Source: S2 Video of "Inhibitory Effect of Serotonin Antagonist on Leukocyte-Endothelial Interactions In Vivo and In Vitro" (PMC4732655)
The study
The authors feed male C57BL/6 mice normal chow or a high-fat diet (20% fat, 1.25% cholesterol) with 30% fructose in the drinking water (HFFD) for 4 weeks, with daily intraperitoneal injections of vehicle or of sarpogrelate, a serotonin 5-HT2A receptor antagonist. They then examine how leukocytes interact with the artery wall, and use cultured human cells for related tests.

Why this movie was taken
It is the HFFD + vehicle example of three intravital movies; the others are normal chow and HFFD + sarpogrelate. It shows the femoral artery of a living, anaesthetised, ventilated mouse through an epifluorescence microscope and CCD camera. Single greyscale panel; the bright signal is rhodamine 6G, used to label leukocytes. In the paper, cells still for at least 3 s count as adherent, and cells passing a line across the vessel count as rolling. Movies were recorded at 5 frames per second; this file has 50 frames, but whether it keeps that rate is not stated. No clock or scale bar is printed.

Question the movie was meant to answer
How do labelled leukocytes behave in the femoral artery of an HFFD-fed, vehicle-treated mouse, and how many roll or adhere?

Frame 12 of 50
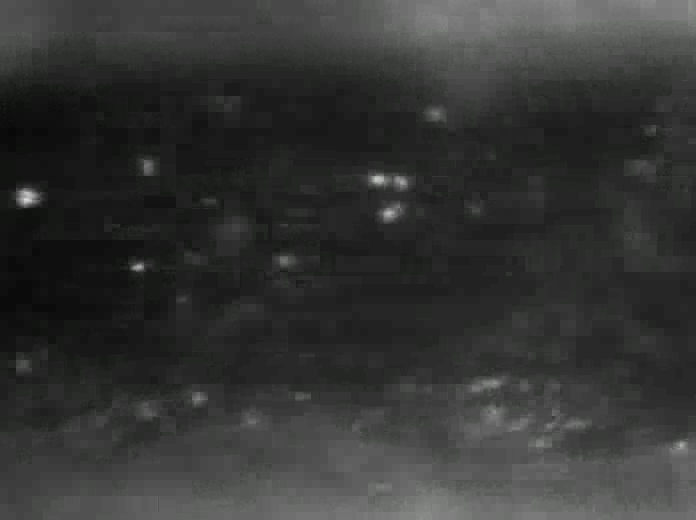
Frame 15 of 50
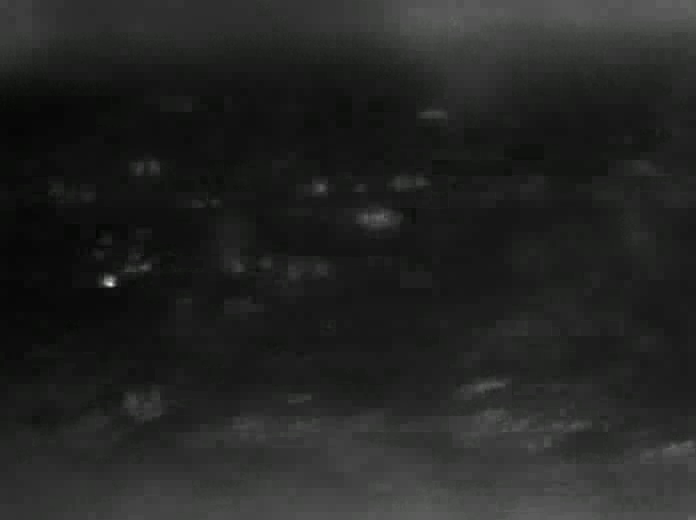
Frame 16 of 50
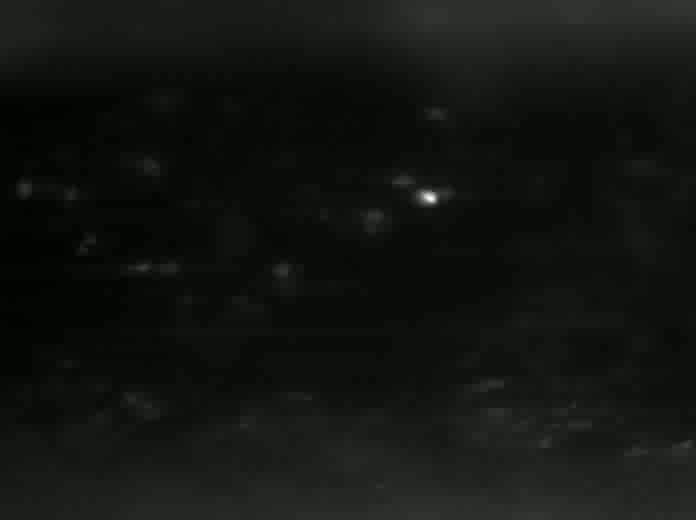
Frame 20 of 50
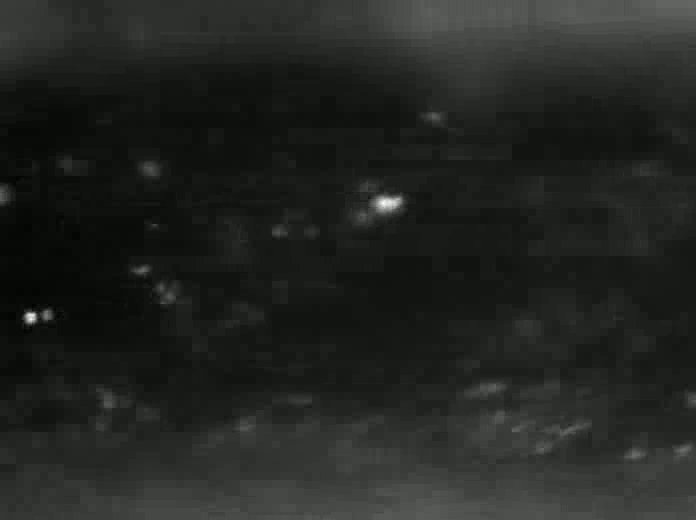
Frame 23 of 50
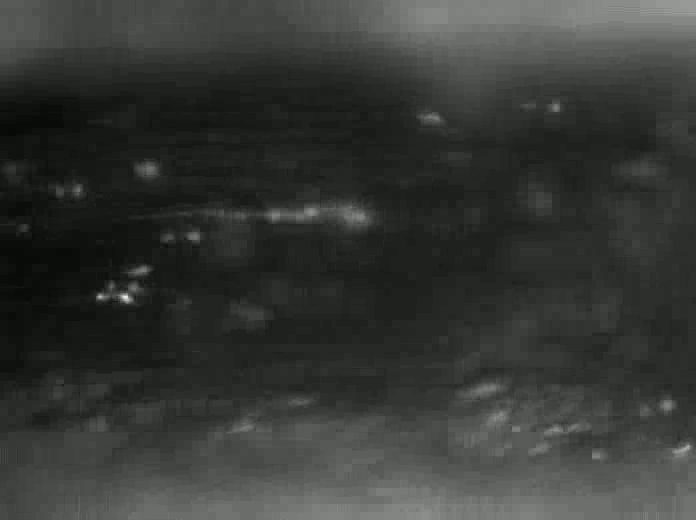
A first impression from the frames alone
Small dye-labelled bodies, possibly platelets, reach the flattened cell and pass it as a loose group. Seen: bodies much smaller than the round leukocytes gather beside the flattened cell at frames 13-17. A second group comes from just upstream (frames 19-20), draws level (22-23) and leaves together (24-26), with its members staying close. Frame blending doubles some, so the true number is lower than it looks. Established: rhodamine 6G also labels platelets, which carry and release serotonin. Inference: this could be a platelet or small-aggregate meeting with a held leukocyte, which would put the serotonin source next to an adherent cell in a study of 5-HT2A blockade. Small or partly defocused leukocytes remain possible.

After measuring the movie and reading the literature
Small passers-by are probably ordinary rolling leukocytes
In one movie of an inflamed mouse artery, the small bright bodies that seem to gather beside a stuck cell are only a few bodies, duplicated by frame blending, that drift past it; they are probably small rolling leukocytes, but without a marker platelet clumps cannot be ruled out.

What the bodies are cannot be tested here: the movie has one dye, no platelet or leukocyte marker, and blended frames. What follows is one held cell, two passages, one movie.

In the femoral artery of this high-fat, high-fructose-fed mouse, small bright bodies do pass a leukocyte held on the wall, at frames 13-17 and again at 20-26. The first reader saw that correctly, and the second group does stay loosely together. The gathering is weaker than it looks.

First, the number is inflated. Neighbouring frames are blended, so a body appears where it is and where it is about to be: 21 of 165 moving detections recur in place one frame later, against 10 of 776 at longer lags. Read this way the second group is mainly two bodies, and the first is a few bodies following one another in separate lanes.

Second, size cuts both ways. The group is smaller than other movers in that part of the field, 6.9 x 8.0 against 8.6 x 11.1 px (nominal p about 0.02), and only 4 of 95 other fits are as small on both axes. This supports the reader and lowered my confidence. But the bodies are as wide across the flow as the held cell itself (p=0.45), and a second pair elsewhere measures 7.0 x 9.0. With a x20 objective, as in the group's earlier paper, and assumed 2x2 binning, they are about 4-5 um: large for single platelets, possible for an aggregate or a small leukocyte.

Third, no action of the held cell on them is shown. The leading body moves only 4 px between frames 21 and 22, beside the cell, but a body about 100 px away moves only 6 px in that interval, pointing to the pulse or frame timing; this rests on one comparison, and the step correlation is not significant (n=5). Movers come near the held cell in 8 frames, against 5-12 for control points (5 against 4-10 without this group).

Rhodamine 6G does label platelets, so the platelet reading is reasonable but unsupported. The authors count passing bodies as rolling leukocytes and arrow such spots in Fig 2A; their platelet tests are in vitro. Neither of the two other movies shows it (0 of 2), but they contain almost no labelled cells.

Most likely: small rolling leukocytes, about 70%; platelet aggregates, about 15%. Serotonin delivery is untested. Low interest.

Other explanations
1. Platelet aggregates, about 15%. For: rhodamine 6G labels platelets as well as white cells (PMC3919751); the group is smaller than other movers. Against: same cross-flow width as the held cell; about 4-5 um is too large for single platelets on the inferred scale. Untested: no marker.
2. Non-leukocyte fragments or other small labelled particles, about 8%. For: small size. Against: nothing direct.
3. Real capture or braking at the held cell by either cell type, about 6%. For: the 4-px step beside it. Against: shared slow step, no arrest, no excess of movers, centres mostly 13-30 px to one side. Two passages cannot exclude a brief contact.
4. No moving bodies at all, under 1%. Against: consistent motion over several frames.

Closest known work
Nearest opened for the biology: PMC3919751 (passages): serotonin promotes leukocyte rolling in mouse mesenteric veins; says rhodamine 6G labels platelets and white cells. Same: dye, rolling cells, serotonin. Differs: veins, fluoxetine, no group passing a held cell.
PMC4732655 (opened): same movie; such bodies are counted as rolling leukocytes.
PMC3098847 (opened, passages): same group's femoral artery method, x20; a search for 'platelet' returned no passage.
PMC4673595 (opened, passages): review of platelets binding leukocytes in flow and bridging them to the wall; the proposed mechanism is known.
PMC8394465 (opened, passages): rhodamine 6G rolling reduced without platelet BMP-4; venules.
PMC5116072 and PMC3176312 (abstracts only): platelet-neutrophil binding in lung infection; platelet-specific intravital labels.
Left as new: nothing shown. Only the arterial HFFD setting would be new, if the bodies proved to be platelets.

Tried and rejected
My first size comparison used hand-transcribed fits and a reference set that included the group; replaced by a check, which shows the group is smaller than other movers. My first proximity count also included the group; repeated without it (5 frames at the held cell, 4-10 at controls), same conclusion. Step correlation: n=5, p=0.23, not relied on. Wall-shift registration: mostly within 8 px, so wall motion does not explain the passage; the f17 shift at the held cell is confused by a passing body. Brightness between frames not comparable: frame mean 10.7-83.4 while the maximum stays at 197-255, implying per-frame display scaling. Artery diameter as an independent scale: the PMC3680395 passages gave only fractional diameter.

